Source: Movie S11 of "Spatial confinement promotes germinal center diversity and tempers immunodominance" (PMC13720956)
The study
The authors use mice with defects in the Gα13 signalling pathway, previously linked to keeping GC B cells confined, to ask what GC confinement does for the B cell response.

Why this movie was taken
It is one of several live recordings comparing Arhgef1+/- controls with Arhgef1-/- mice; this one is Arhgef1-/- (Arhgef1 is a Gα13 effector). An explanted popliteal lymph node from an immunized, tamoxifen-treated mouse was imaged by multiphoton microscopy. Aicda-CreERT2 with the Confetti reporter labels GC B cells in random colours: RFP red, YFP green, GFP cyan, CFP blue. Second harmonic signal is also blue; macrophages autofluoresce in several channels. White dashed lines at the start mark initial GC regions. Spheres and trailing lines (past 350 s), gray or yellow, are the authors' tracks of cells outside or near GC borders; only the RFP channel was tracked, and low-displacement cells were filtered out. Single panel; 60 µm stack every 35 s for about 117 min; clock in min:sec; scale bar 50 µm.

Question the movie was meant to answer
How do labelled cells outside or near the GC borders move, and where do they go, during the recording?

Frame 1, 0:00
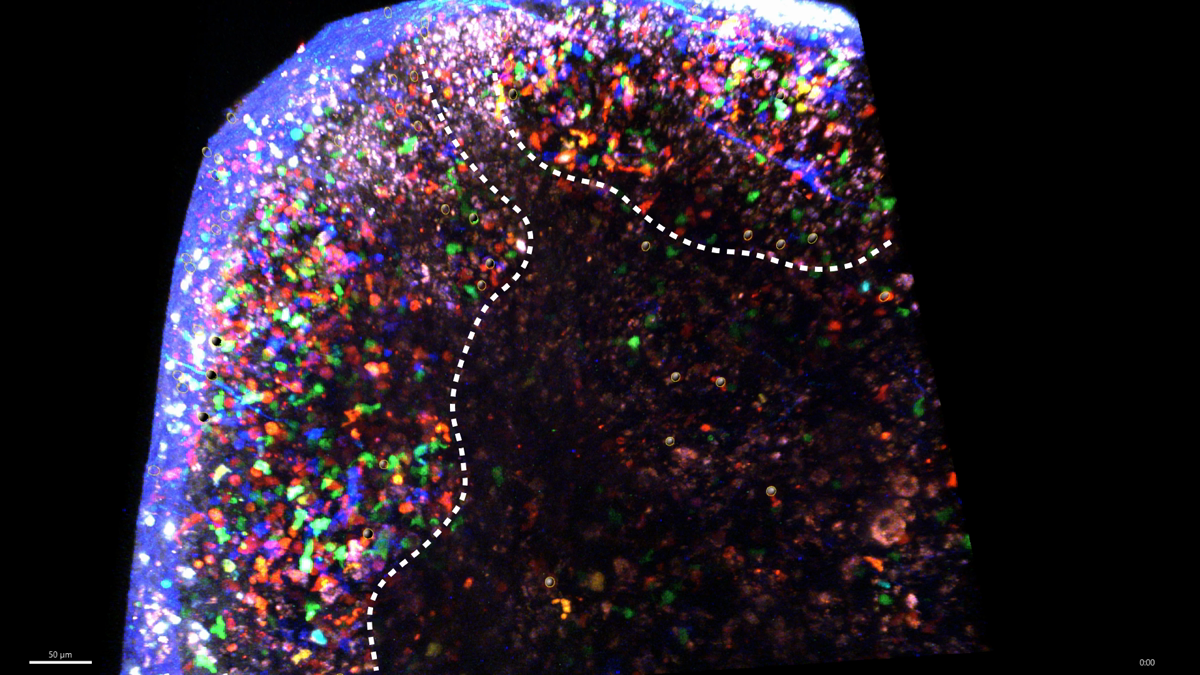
Two germinal centers (GCs) are packed with labelled B cells, yet labelled cells also lie outside their borders, so confinement already looks incomplete. In a GC, B cells proliferate, mutate their antibody genes and compete for antigen on follicular dendritic cells and for T cell help. From other work, they are held there partly by S1PR2, which signals through Gα13 and Arhgef1 to activate Rho and restrain migration away from the GC center. This node lacks Arhgef1, so the recording tests whether cells beyond the border wander locally, return, or travel farther into the node.

Both GCs sit beneath the collagen-rich capsule, which gives the second harmonic signal. Each holds an intermingled mix of Confetti labels with no one label dominating, suggesting many independently marked cells rather than one large clone. Beyond the dashed borders, labelled cells thin out sharply but do not vanish: single cells are scattered through the deeper tissue, and some tracked RFP cells begin there, while others begin near the borders or beside the capsule. The outliers could be escaped GC B cells, or memory or plasma cells that exited normally, since the label persists; some dim, multichannel bodies are probably macrophages. One frame cannot show movement, or whether this scatter exceeds the control.

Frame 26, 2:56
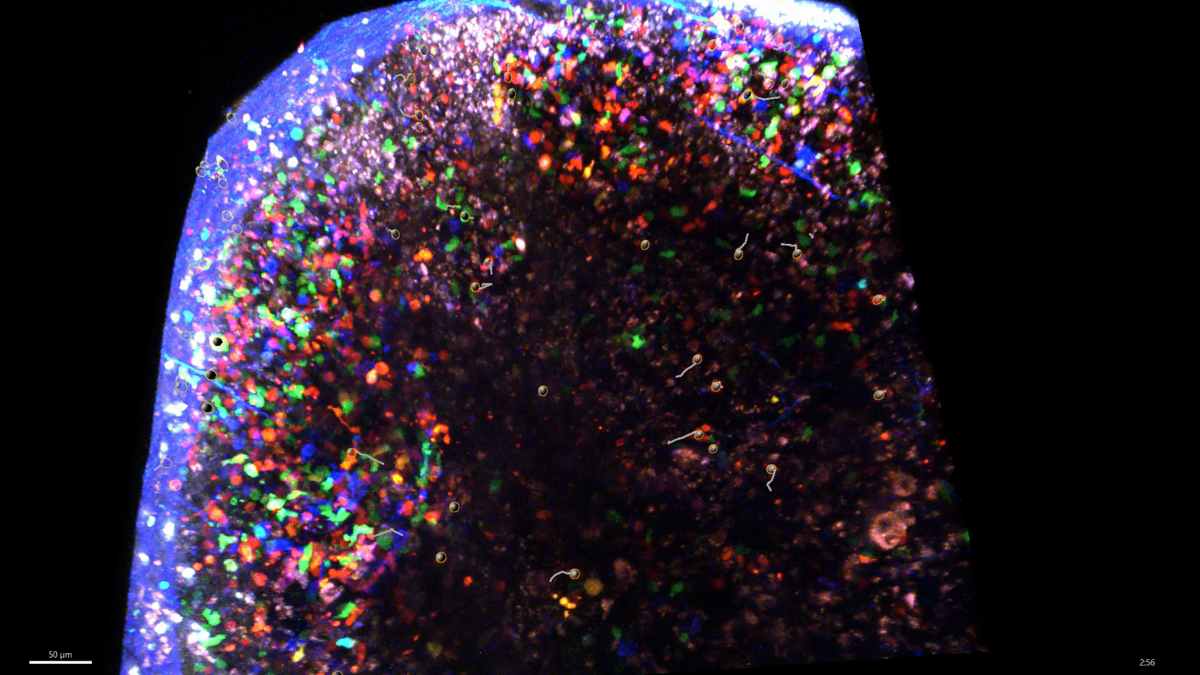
Labelled B cells are migrating actively on both sides of the GC edge within three minutes, and they share no common direction, so this is individual crawling rather than a mass outflow. Several tracked RFP cells deep outside the GCs moved about 17–25 µm, a net 6–8 µm/min, while two others barely shifted. The large, probably macrophage, body nearby stayed put, which rules out tissue drift.

At the edges, behaviour is mixed. One cell in the upper GC moved outward to about the initial border. In the other GC, one cell moved about 28 µm inward, while two near the border hooked back on themselves. Three more tracks begin on or beyond that border, but their origin is unclear because cells can enter the stack from above or below.

Both GCs remain densely packed. Without Arhgef1, weakened Rho-dependent restraint probably lets cells stray past the edge, though chemoattractant cues such as CXCL13 may still draw some inward. The tracks exclude low-displacement cells, so they overrepresent movers.

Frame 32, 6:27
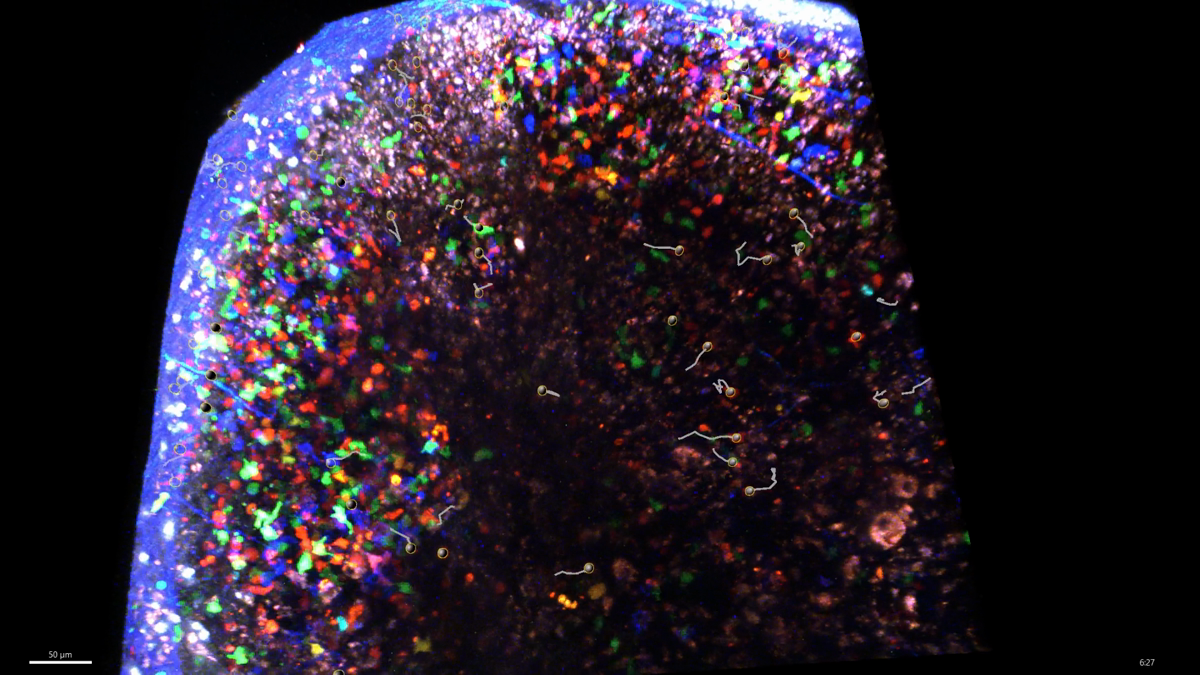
The outlying B cells now move mostly as individual wanderers, alternating runs with turns and pauses, with neither mass return nor mass exodus. Deep in the node, one tracked RFP cell ran about 31 µm away from the left GC (near 9 µm/min); another, just outside the upper GC, ran about 28 µm parallel to its edge. Nearby cells folded their paths, and one went about 13 µm and came back. That favours random-walk motility over steering by one strong gradient, though a weak bias could still be hidden.

Traffic at the edges goes both ways. In the left GC, the inward-moving cell went about 18 µm further and slowed, a cell that began right on the initial border moved about 18 µm along and slightly inside it, and another moved outward to the border, then lingered there. In the sparse deep part of the upper GC's outline, one cell headed toward its dense population. Return attraction, probably CXCL13, may thus persist without Arhgef1. Both GCs stay densely filled, so any leakage is slow compared with this interval.

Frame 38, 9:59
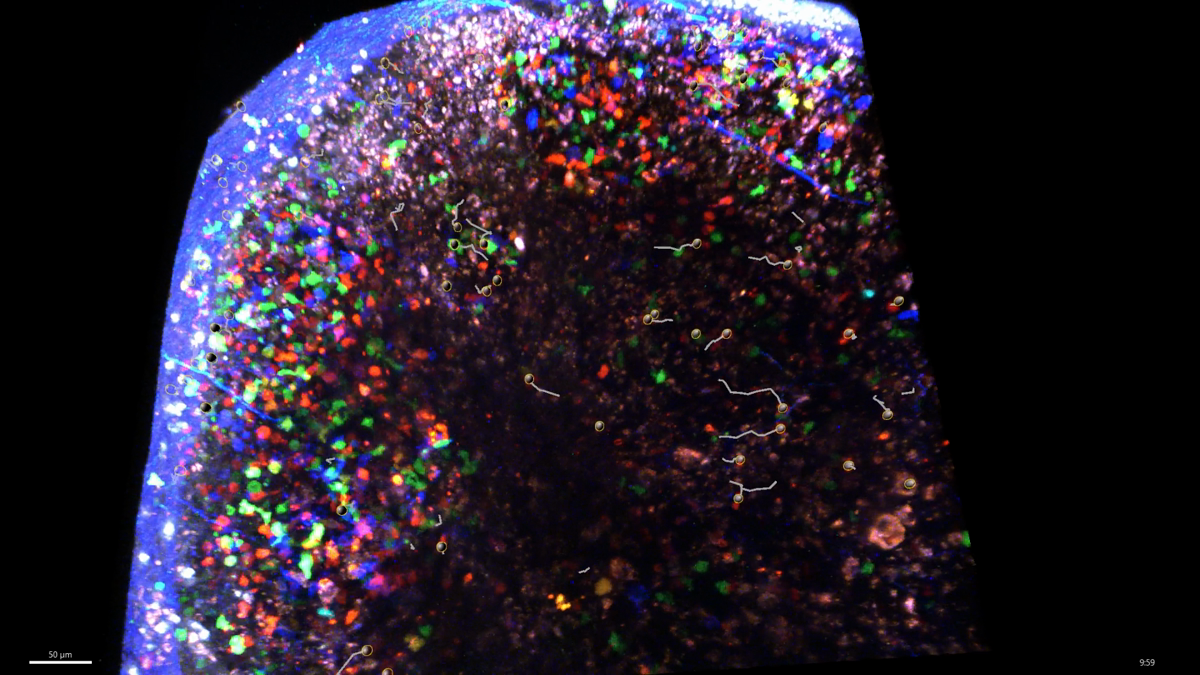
The outlying B cells keep exploring the deep tissue, and some now combine short pauses into long runs. One tracked RFP cell that had been circling in place broke into a roughly 45 µm run, about 12 µm/min, and its neighbour extended its earlier run by some 37 µm. A third nearby cell turned back and slowed. These bouts fit amoeboid crawling, probably along stromal fibres.

Five cells here moved away from the left GC and two toward it, while the large, probably macrophage, body again stayed put. My random-walk reading is therefore less secure: a local guidance cue or shared tissue path is possible, though seven cells cannot establish a bias.

Just inside the left GC's initial border, where it bulges toward the upper GC, a small cluster of cells mostly milled locally, and a cell beside the left GC's deep edge barely moved. Both GCs remain densely filled, so incomplete confinement still coexists with substantial retention. Several tracks ended, probably because cells left the imaged depth or were lost, so their destinations are unknown.

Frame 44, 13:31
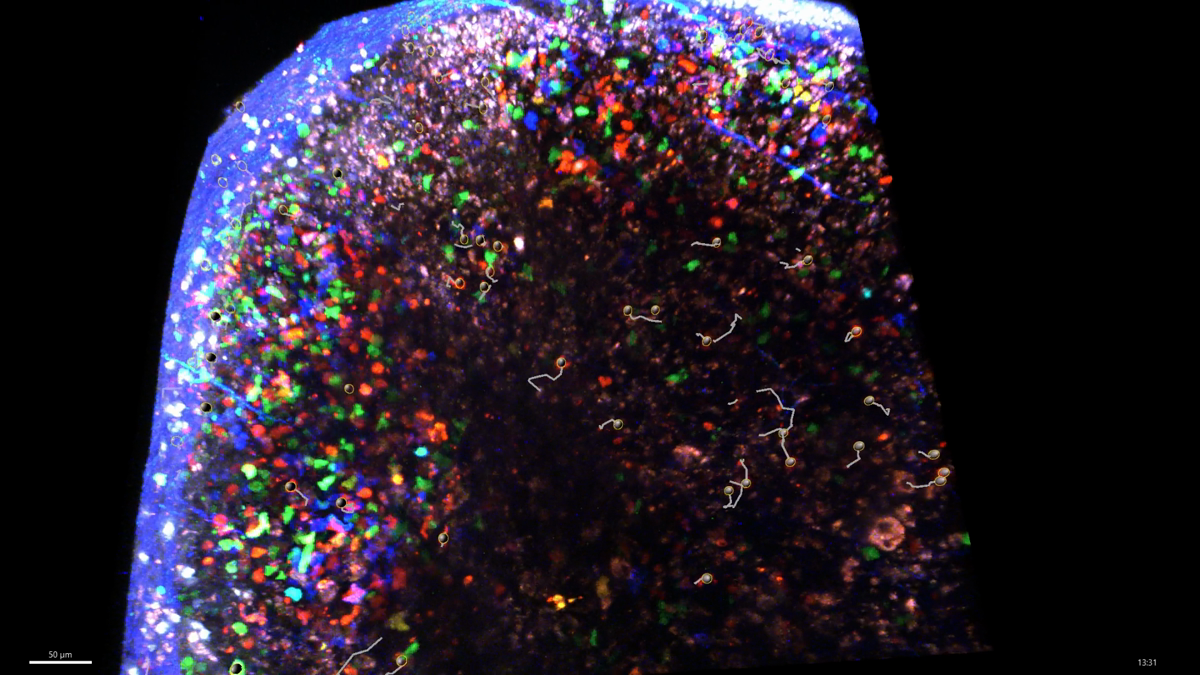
The outlying B cells are turning more than running on, so each one's heading seems to last only a few minutes. Outside the left GC, the tracked RFP cell that had been approaching it reversed within about a minute and crawled roughly 28 µm back toward deep tissue. Of the two long-distance runners, one turned sharply deeper into the node while its neighbour nearly stalled. Their paths pass close together, so their identities are less secure.

Several other cells continued away from the left GC by 15–25 µm, but a few moved toward it. This mix weakens the single guidance cue I considered earlier and better fits persistent random crawling, probably with stromal fibres setting turns, although a weak outward bias remains possible.

The cluster just inside the left GC's border still mills locally. At that GC's deep edge, one cell barely moved, while a newly tracked cell inside advanced about 16 µm toward the capsule. Both GCs stay densely filled, so retention without Arhgef1 is leaky rather than abolished.

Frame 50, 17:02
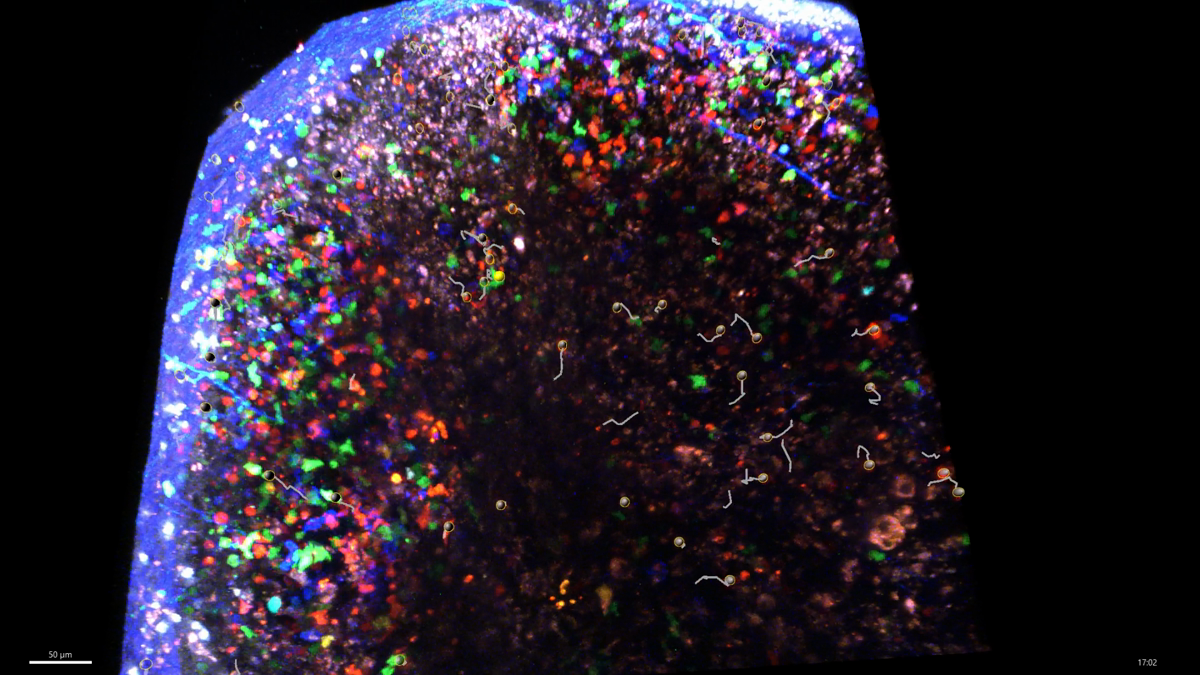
The outlying B cells are still exploring locally, with shorter net advances of about 14–23 µm (4–7 µm/min) and no runs like the earlier 45 µm one. In the tissue beyond the left GC, the tracked RFP cell that had turned back from it veered again and slowed, covering only about 14 µm toward the upper GC. Deeper, another cell moved about 23 µm that way, but both remain far from its border. Several others again moved 15–20 µm away from the left GC, outnumbering those moving toward it, so a weak outward bias stays open, although turns and hooks still suit persistent random crawling.

Inside the left GC, the cell heading toward the capsule advanced roughly another 19 µm. It may be heading toward the light zone, which usually faces the capsule, but no zone marker is shown. A cell at that GC's deep edge shifted only about 10 µm, and the cluster just inside its border kept milling. No tracked outlier reached either GC's dense population; several tracks ended with destinations unknown.

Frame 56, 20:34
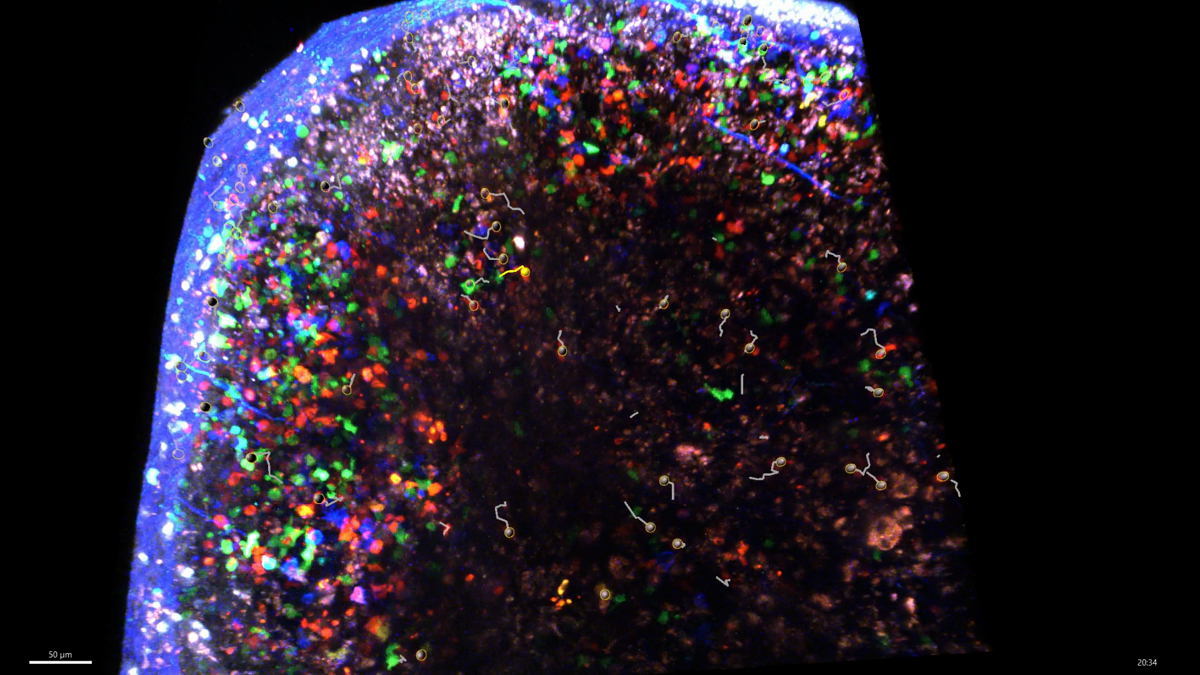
The cluster of B cells just inside the left GC's border, which had mostly been milling in place, is now loosening. The RFP cell the authors track in yellow left it and crawled steadily about 21 µm outward (6 µm/min), ending right at the initial border or a few micrometres beyond. Another cell beside the cluster moved roughly 24 µm toward the capsule along the inner side of the same border. Local milling may thus be a temporary state between runs rather than lasting retention.

Headings elsewhere remain mixed. Deeper in the node, one cell that had been nearly still ran about 28 µm away from the left GC. A cell outside that GC moved slightly toward it, then turned and travelled along its edge. The cell approaching the upper GC reversed and lost most of its gain. This still fits persistent random crawling, perhaps with a weak outward bias.

Inside the left GC, the capsule-directed cell advanced another 20 µm, then slowed; a neighbour moved about 14 µm the same way. No tracked outlier reached either GC's dense population, and both GCs remain densely filled.

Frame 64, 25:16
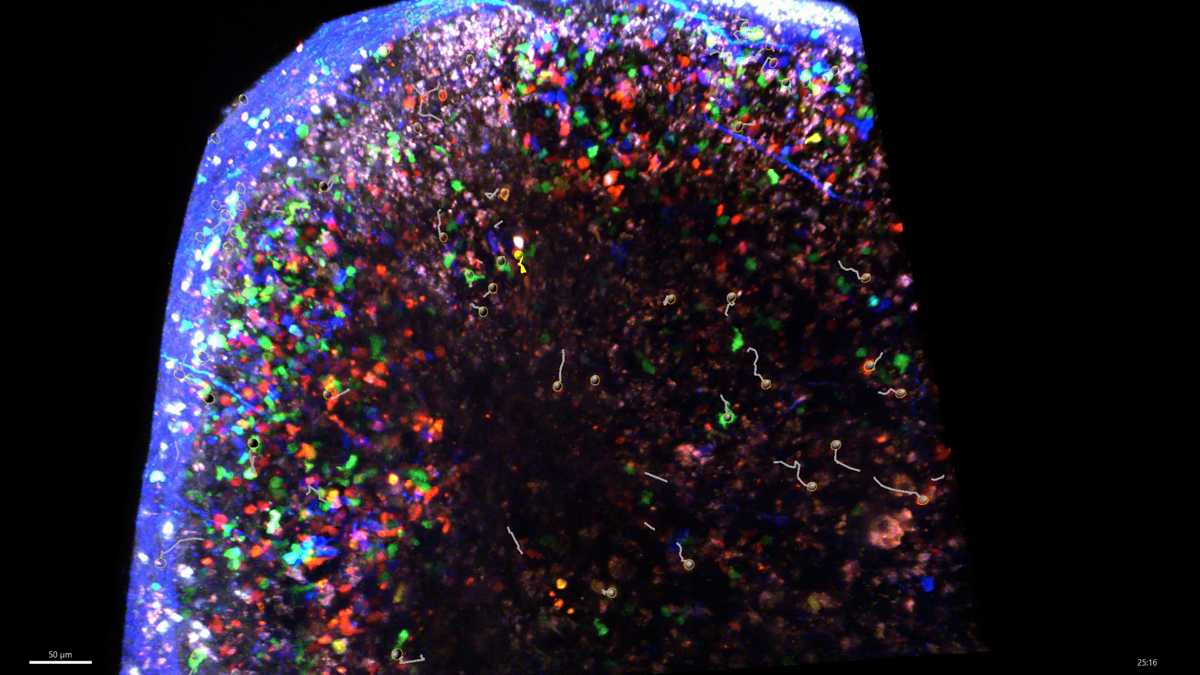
The B cell tracked in yellow did not keep leaving the left GC. It paused at the border for about two minutes, then turned and crawled roughly 14–16 µm toward the capsule, ending about 8 µm back inside the initial border, beside a stationary bright cell, probably a macrophage, though overlap in depth could mimic contact. Its departure now looks like a short excursion, not the start of a long exit.

Deeper in the node, turning still separates neighbours: one RFP cell ran about 36 µm away from the left GC (roughly 8 µm/min), while another starting nearby went about 22 µm the opposite way. Two others advanced about 30 µm deeper and farther from that GC, and another crawled 28 µm deeper, along its flank. Outward moves again outnumber returns, so a weak bias remains plausible on top of persistent random crawling.

Inside the left GC, one cell moved about 15 µm toward the capsule. Both GCs remain packed, and apart from the yellow cell's shallow loop no tracked outlier visibly re-entered either.

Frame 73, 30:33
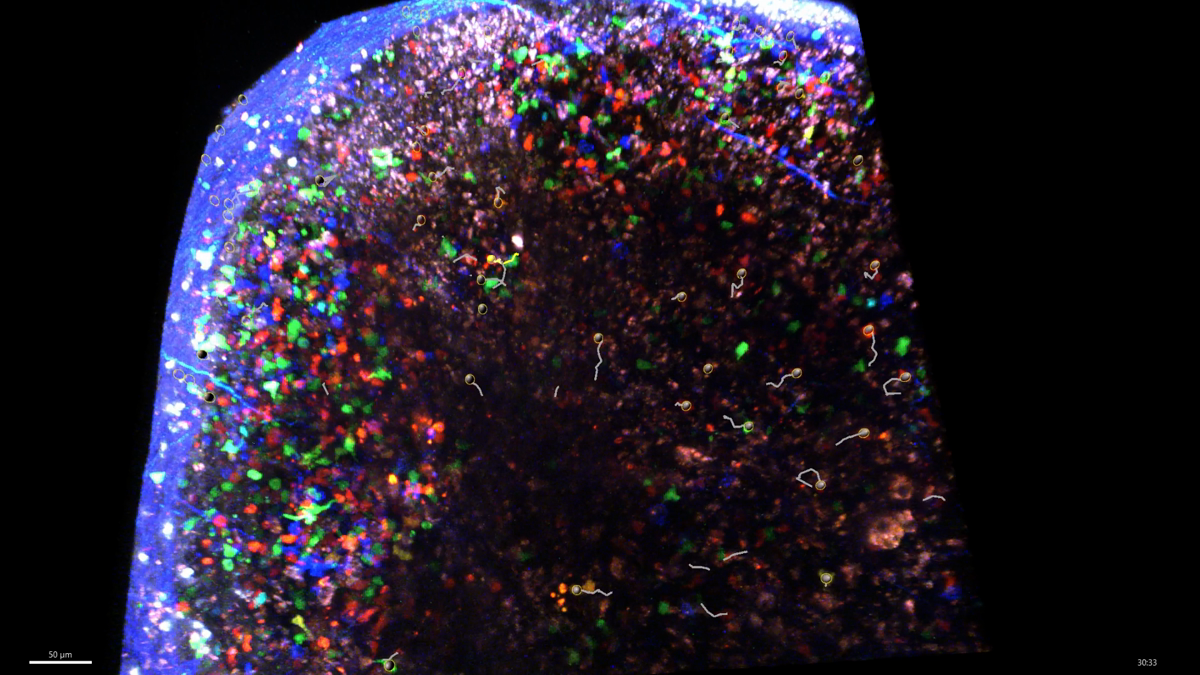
The B cell tracked in yellow left the bright body, probably a macrophage, within about two minutes and crawled back roughly 20 µm into the cluster, more than 20 µm inside the left GC's initial border, where it nearly stalled. Any contact was therefore brief, and its whole excursion now looks like a loop out to the border and back. This again suits persistent random crawling with short-lived polarity, although a weak local attractant around the cluster, or residual retention at the border, could also draw it back.

More outliers now head toward the GCs. One RFP cell ran about 35 µm toward the upper GC (near 7 µm/min) but stopped far short of it. A newly tracked cell advanced about 16 µm toward the left GC, and another deep in the node moved about 28 µm in that direction. Farther away, one cell reversed and ran about 24 µm away from the left GC, while a neighbour looped. This weakens the case for a steady outward bias. Both GCs stay packed, with no clear re-entry from deep tissue.

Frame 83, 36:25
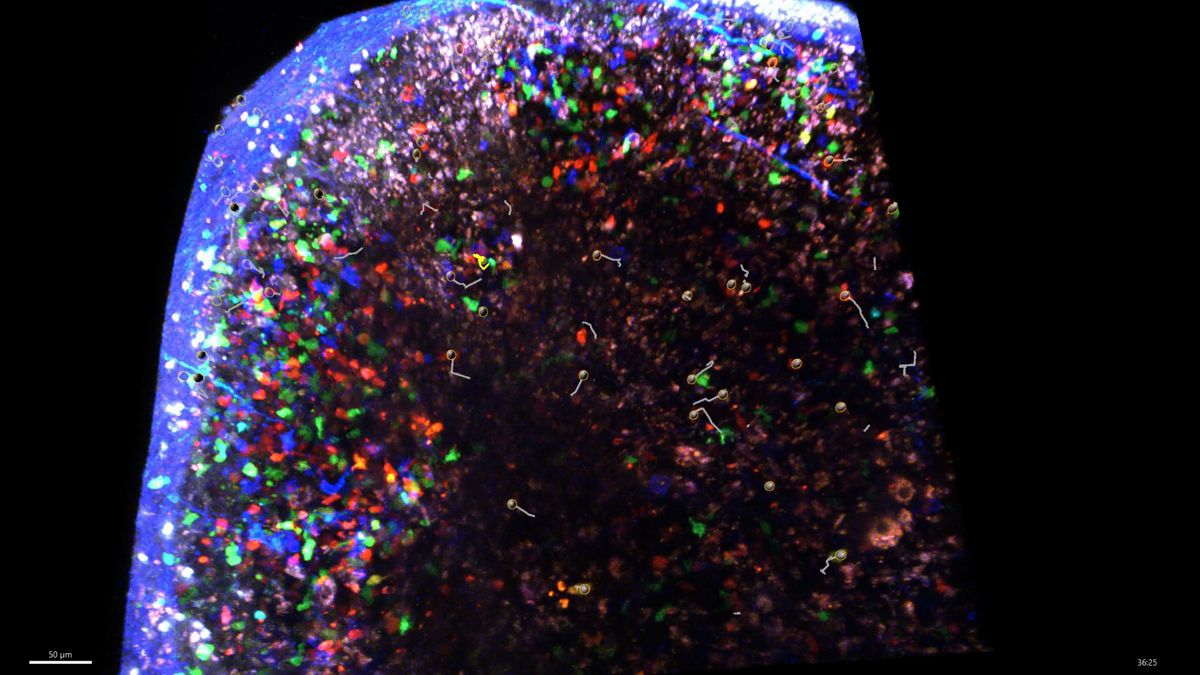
More outlying B cells now crawl toward the left GC than away, and one crosses back over its initial border. That tracked RFP cell approached by about 16 µm, crossed at around 33 minutes, then turned and followed the border's inner side toward the capsule, ending about 9 µm inside, in thinly labelled tissue. Its turn argues against strong attraction all the way to the dense population.

Deeper, another cell moved about 20 µm toward the left GC in roughly three minutes. In the cluster inside the border, a cell went about 25 µm farther into the GC, quickly at first and then more slowly. The yellow-tracked cell stayed in the cluster with little net movement, so milling can last several minutes. Elsewhere neighbours still diverged: two moved about 20–25 µm toward the left GC while one moved similarly away. Farther off, another ran about 33 µm toward the upper GC.

The earlier outward bias now looks like sampling of short-lived headings. CXCL13 may still bias some cells inward, but persistent random crawling explains the mixture. Both GCs remain packed, showing substantial retention without Arhgef1.

